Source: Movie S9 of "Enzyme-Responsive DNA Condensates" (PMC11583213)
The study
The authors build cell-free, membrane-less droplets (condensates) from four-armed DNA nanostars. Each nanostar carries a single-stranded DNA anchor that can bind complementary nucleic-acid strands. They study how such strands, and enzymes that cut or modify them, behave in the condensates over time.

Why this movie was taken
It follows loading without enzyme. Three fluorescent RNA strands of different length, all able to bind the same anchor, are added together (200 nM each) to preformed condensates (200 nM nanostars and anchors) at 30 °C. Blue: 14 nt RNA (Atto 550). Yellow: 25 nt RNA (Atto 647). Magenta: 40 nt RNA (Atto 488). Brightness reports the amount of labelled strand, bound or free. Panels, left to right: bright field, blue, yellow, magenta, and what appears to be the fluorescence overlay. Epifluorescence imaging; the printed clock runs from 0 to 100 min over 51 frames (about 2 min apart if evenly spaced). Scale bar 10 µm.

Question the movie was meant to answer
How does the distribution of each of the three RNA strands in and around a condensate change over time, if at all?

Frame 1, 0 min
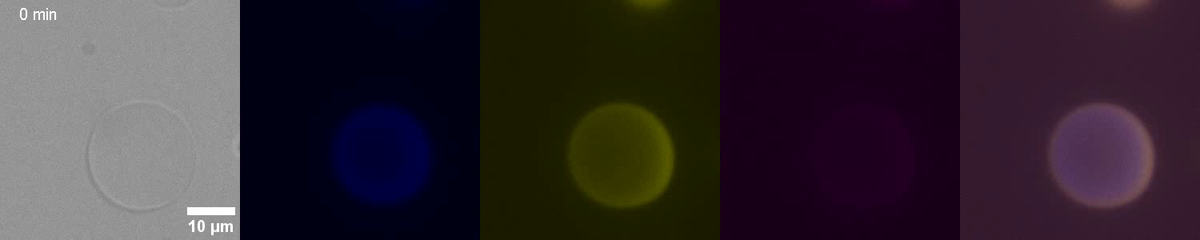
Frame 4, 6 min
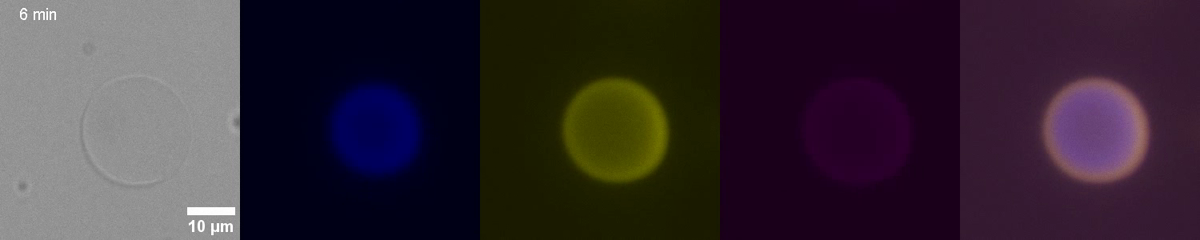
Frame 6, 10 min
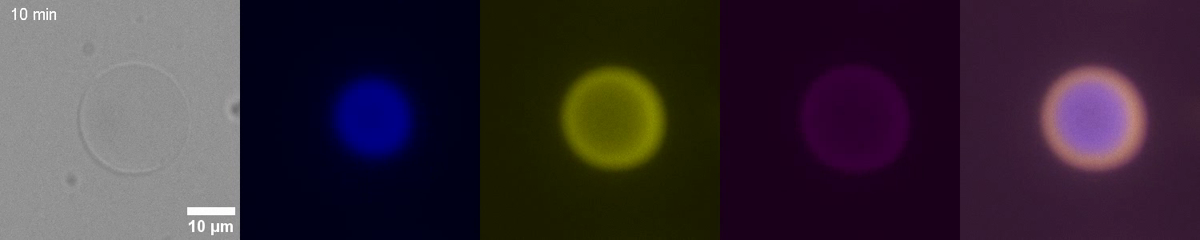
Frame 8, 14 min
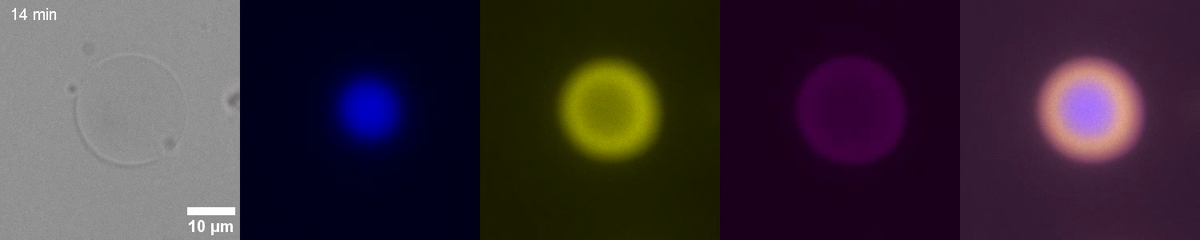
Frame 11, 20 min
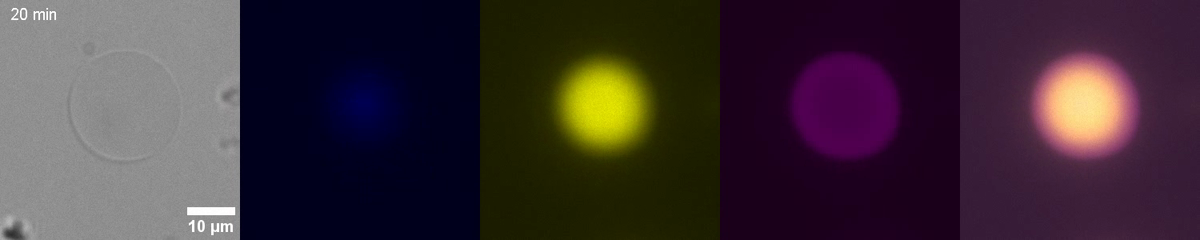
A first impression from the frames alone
Two exchange fronts cross one droplet in order of strand length, like a displacement train. Frames show: the 14 nt core retreats behind a 25 nt layer (0-20 min), then the 25 nt core is replaced by 40 nt RNA advancing from the edge (about 14-56 min). At 14-16 min all three form concentric zones, although all were added together and no enzyme is present. Established knowledge: in displacement chromatography, weaker binders run ahead of stronger ones competing for the same sites. Inference: the droplet acts as a spherical displacement column. Its pattern would be a one-off relaxation powered by binding free energy, with layers set by arrival and exchange rates and the end state set by affinity. The same process could make a timer, since the centre passes through 14, 25 and then 40 nt states.

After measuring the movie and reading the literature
Longer RNA strands push out shorter, edge inward
Three RNA strands that bind the same docking site fill a DNA droplet one after another, and each longer strand replaces the shorter one from the edge inward; the authors report this themselves, and it was first shown with DNA strands in 2022.

A porous DNA droplet with one kind of docking site is offered three RNA strands. The first reader saw the strands take over in order of length, from the edge inward, and compared this with displacement chromatography.

The tests this most needs are missing. No movie swaps all three dyes, none uses equal-length strands of different affinity, and length, speed and binding strength rise or fall together by design. So the sequence is seen; its cause is inferred.

The sequence is there, in one droplet of one movie. The 14 nt strand fills the droplet, then retreats from 0.98R to 0.43R in 18 min with the 25 nt rim closing behind it. The 25 nt strand holds the centre at 20-24 min and is replaced by 40 nt by 56 min. The second exchange is broad: some 40 nt seems to be in the core early, and the 25 nt core fades in place near 0.5R. There is no clipping or repeated frame.

Competition, not fading, explains the retreat: in 3 of 3 single-strand movies the strand enters and stays for 120 min. In S9 one set of brightness weights keeps the summed signal nearly constant from 14 min (rms 0.037 against 0.176 with 25 nt time-reversed), although the rim falls short until about 24 min and the 14 nt control is weak. S10 agrees from 60 min, with unstable weights. Longer displaces shorter in 2 of 2 other competition movies. In S11 Atto 488 and 647 are swapped between lengths and the shorter is still the core, although its 25 nt strand is uracil DNA. Exchange is incomplete at the end of both movies.

One result counts against the simple arrival story. Alone, 25 nt fills about as early as 14 nt, and at clock 0 the longest strand shows the highest signal. Different mixing delays and droplets could do this, but these movies do not show arrival by length cleanly.

The interpretation is right in substance and belongs to the authors. The text gives the order, the toehold mechanism and the equilibrium end point; Figure S8 draws the zones and plots 873 condensates. The nearest earlier paper opened, PMC9523701, has length-ordered inward fronts, up to five domains, confocal maps and a fitted model. Overshoot of a fast weak component is known in zeolites (PMC4518250).

What is left is a name and one untested idea, that evicted strands are recaptured deeper in. Core 14 nt does rise as its total falls slightly, but uptake and blur could do the same. Real, ordinary here, and already published.

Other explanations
1. Bleaching or spontaneous release: about 1%. Against: 3 of 3 single-strand movies retain signal to 120 min. 
2. Dye-driven order or cross-talk: about 2%. Against: partial swap in 1 of 1 movie (S11). Limits: uracil DNA, another anchor, Atto 550 never swapped. 
3. Focus or epifluorescence geometry: under 1% for the order; but it limits front widths and radii, and may explain part of the rim deficit in the weighted sum. 
4. Quenching as neighbours bind: about 1%. Against: complementary rises and retention when alone; not directly tested. 
5. Order from diffusion alone: about 1%. It cannot explain loss of early strands, which stay when alone.

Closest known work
PMC9523701 (opened; by topic and authors' description, ref 27): nearest. Same: strands of increasing length displace one another at a shared base strand in DNA condensates, inward fronts, up to five concentric domains, confocal I(r,t) maps, fitted reaction-diffusion model. Differs: DNA not RNA, amphiphilic nanostars, excess strands; evicted strands described as released back into solution. 
PMC11583213 (source, opened). 
PMC4518250 (opened): in zeolite, the faster component enters first, overshoots and is then displaced by the slower one; uphill diffusion predicted from isotherm and single-component diffusivities. Same general kinetics, no strand displacement. 
PMC12373509 (abstract only): sharp fronts in DNA condensates, different mechanism. 
What is left as new: only the chromatography wording and the weighted-sum check.

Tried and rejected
Shell inversion: qualitative only, since the final uniform state inverted to 1.40 in the outer shell and 0.76 in the next. Whole-movie occupancy fit: failed, 0.55 at 0 min and 1.22 at 12 min. Fit to totals from 20 min: zero weight for 14 nt, so the late data do not constrain it. Time-reversal controls: strong for 25 nt, weak for 14 nt (0.079 against 0.037). S10 occupancy fit: fails to hold from 40 min (0.75 at centre), weights shift with start time (14 nt 1.65 to 0.95, 40 nt 1.81 to 0.56), so only supportive. S10 and S11 end incompletely exchanged: S10 keeps 221 of a 474 peak in 14 nt, S11 40 nt is 94 at centre against 142 near the rim at 48 min. Late 25 nt radii (after 54 min) ignored as signal is under 15.

